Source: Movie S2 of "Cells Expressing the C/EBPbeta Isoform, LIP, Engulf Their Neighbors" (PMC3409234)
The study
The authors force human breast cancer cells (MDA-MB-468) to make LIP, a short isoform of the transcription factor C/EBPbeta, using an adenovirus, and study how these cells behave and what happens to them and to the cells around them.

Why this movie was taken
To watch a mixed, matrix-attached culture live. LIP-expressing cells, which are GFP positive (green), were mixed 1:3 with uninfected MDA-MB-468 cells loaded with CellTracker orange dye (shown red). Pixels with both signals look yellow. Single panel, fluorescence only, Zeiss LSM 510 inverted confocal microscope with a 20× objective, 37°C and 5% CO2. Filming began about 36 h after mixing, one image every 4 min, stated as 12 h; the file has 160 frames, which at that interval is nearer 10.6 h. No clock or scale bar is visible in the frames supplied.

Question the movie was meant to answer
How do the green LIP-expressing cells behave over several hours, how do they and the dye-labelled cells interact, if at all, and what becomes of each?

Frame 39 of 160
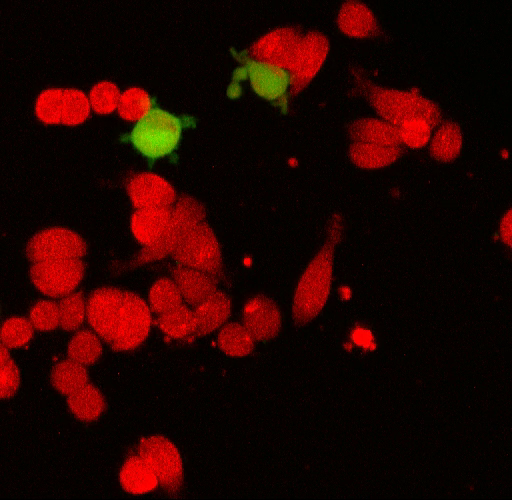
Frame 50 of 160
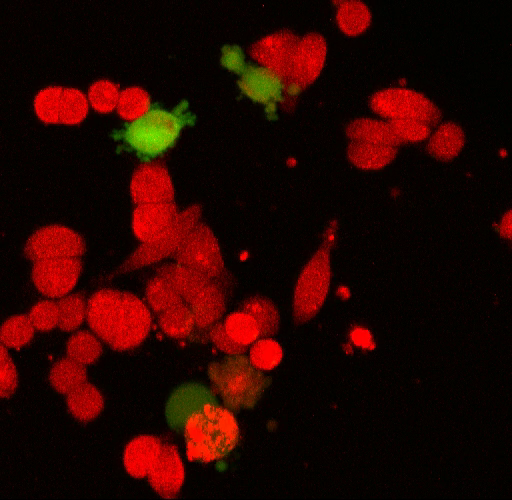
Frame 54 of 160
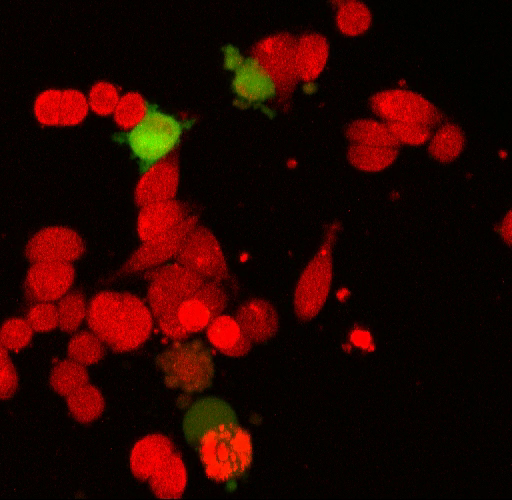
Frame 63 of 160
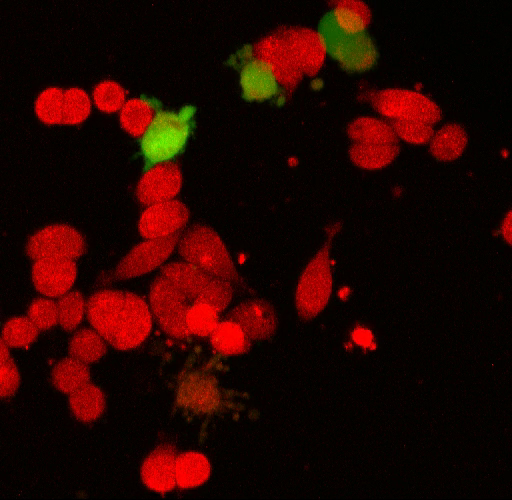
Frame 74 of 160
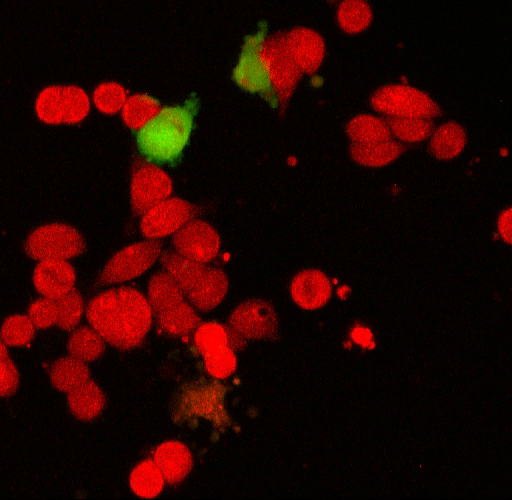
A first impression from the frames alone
Two separate drifting bodies share one architecture: a smooth, dye-poor GFP sphere joined to a dye-containing body. The frames show a smooth GFP sphere tumbling with a body packed with dye clumps (50-60), and a second nearly dye-free GFP sphere joined to a smaller two-signal body (60-64). Soluble GFP entering a ballooned membrane bleb, while protein-bound or compartment-held dye stays behind, would give this sorting. The clumped body has the only strong dye compartments inside GFP, one of them ring-shaped, so it is the best candidate for a cell loaded with internalised neighbour material. If so, ballooning could be a late stage of such cells. A dying cell that fragmented its own dyed cytoplasm, or two adhering cells, would look similar, and no uptake was filmed.

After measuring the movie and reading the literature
Dying hybrid cells with green, dye-poor balloons
Two loose bodies drifting through the culture each have a smooth green balloon fixed to a part holding red dye; in one of the two, green protein fades together in balloon and body, which suggests one dying cell that has ballooned, but nobody filmed where its red dye came from.

The decisive tests are missing: there is no membrane or DNA marker, no z-stack and no GFP-only movie, and neither ballooning nor dye uptake was filmed in either of the two bodies. What follows is limited to those two.

Both drifting bodies have the shape the first reader described. Pair A tumbles below the central chain in frames 48-60: a smooth green sphere, a body packed with bright dye and a green bead on the far side. Through large rotations the sphere stays 30-32 pixels from the body, and the bead 34-37 pixels away at nearly the same angle. Mechanically it is one object. Pair B, whole only in frames 58-63, also keeps its spacing, but its dye is a faint rim.

Two details need correcting. Sphere B may be dye-free, but sphere A is only dye-poor (red/green 0.73-0.93 against 0.24-0.28). The ring-shaped clump is clear in frame 54 alone.

Is each pair one cell? For A there is partial evidence. Red-only cells average below 2 units of green, whereas the clumped body shows 28-41, so it contains GFP. From frame 49 to 58 GFP falls 3.0% per frame in sphere A and 3.4% in its body, but 0.9% in the bead; attached GFP cells do not fall. The simplest reading is one shared, leaking cytosol. Against it, sphere A's red also falls 1.4% per frame, the bead is small and noisy, and pair B shows no clear joint loss. So the loss supports 1 of 2 pairs; B rests on shape and motion.

The source of the dye is untested. The authors say the arriving group had internalised orange cells. A dyed cell infected by carried-over virus would also be double-positive. Clumping does not decide it: in Movie S1 a red cell with no obvious green host has clumped dye, and engulfed cells in Fig. 3 have smooth dye.

Sorting is not universal, because the neighbouring petal-blebbed cell keeps dye in its blebs. None of five other movies shows a convincing repeat, so ballooning cannot be assigned to LIP or to engulfment.

The paper reports the group and its vesicle breakdown, and shows GFP-filled blebs in Fig. 1, but I found no mention of this sorting. Blebbing followed by loss of cell contents is known from other deaths. The observation is confirmed, a single ballooned cell is likely for A and uncertain for B, and the engulfment link is unproven.

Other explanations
1. Two adhering cells (about 20% for A, 35% for B). For: adhesion pairs are common here; S1 has a green sphere touching a beaded red cell; B lacks joint GFP loss. Against for A: dyed body A has green 28-36 versus under 2 in red-only cells, GFP falls in step, and an opposite bead turns with it. Two GFP-positive cells leaking equally remain possible.
2. A dyed cell secondarily infected and then dying, its own cytoplasm clumped (about 35% as the source of dye in A; compatible with ballooning). For: in S1 a red cell has clumped dye and small green dots without an obvious GFP host; engulfed cells in Fig. 3 have smooth, not clumped, dye. Against: double-positive cells are about 30% with Ad-LIP and around 7% with Ad-GFP (Fig. 5B), though double-positivity by flow does not separate these either.
3. Chance optical overlap (about 3%): stable geometry through tumbling is against it.
4. Bleaching, tilt, focus or quenching as the cause of GFP loss in A (about 20%). Against: attached cells do not follow and body red hardly falls. For: sphere red falls somewhat.
5. Small-vesicle disintegration, as the authors describe: fits the petal-blebbed cell (rim R/G 3.4-4.1, core 4.3-6.3), not the large spheres.

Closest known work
Nearest opened: PMC3409234 (source): same cells, double-positive cells and vesicle breakdown reported; left as new is the description of 2 dye-poor green spheres fixed to dyed bodies, and the joint GFP loss in 1.
PMC4111512 (opened by passages): ExoU-poisoned cells round up and bleb before membrane rupture, releasing a GFP-tagged marker on lysis. Same: blebbing, then marker loss. Different: trigger, no two-dye sorting, no cell-in-cell.
PMC5752838 (review, opened by passages): membrane changes in lytic death. Same general class; no GFP/dye sorting in the passages read.
PMC8293990 and PMC10987646 (only abstract openings seen): swelling, blebbing and rupture in other lytic deaths.
Five searches gave no matching report on ballooning host cells; this is a thin search.

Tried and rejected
Dye ring as a vacuole: frame 54 only. Both spheres dye-free: A has 3-4 times B's red/green. S1 sphere beside beaded red cell as a repeat: positions change. S3 doublet: saturated, no dye body. Generalising the GFP loss to both pairs: B does not show it. Pair B values after frame 63 discarded, since segmentation picks up an attached cell. Petal-cell values from frame 150 on discarded as tiny fragments.

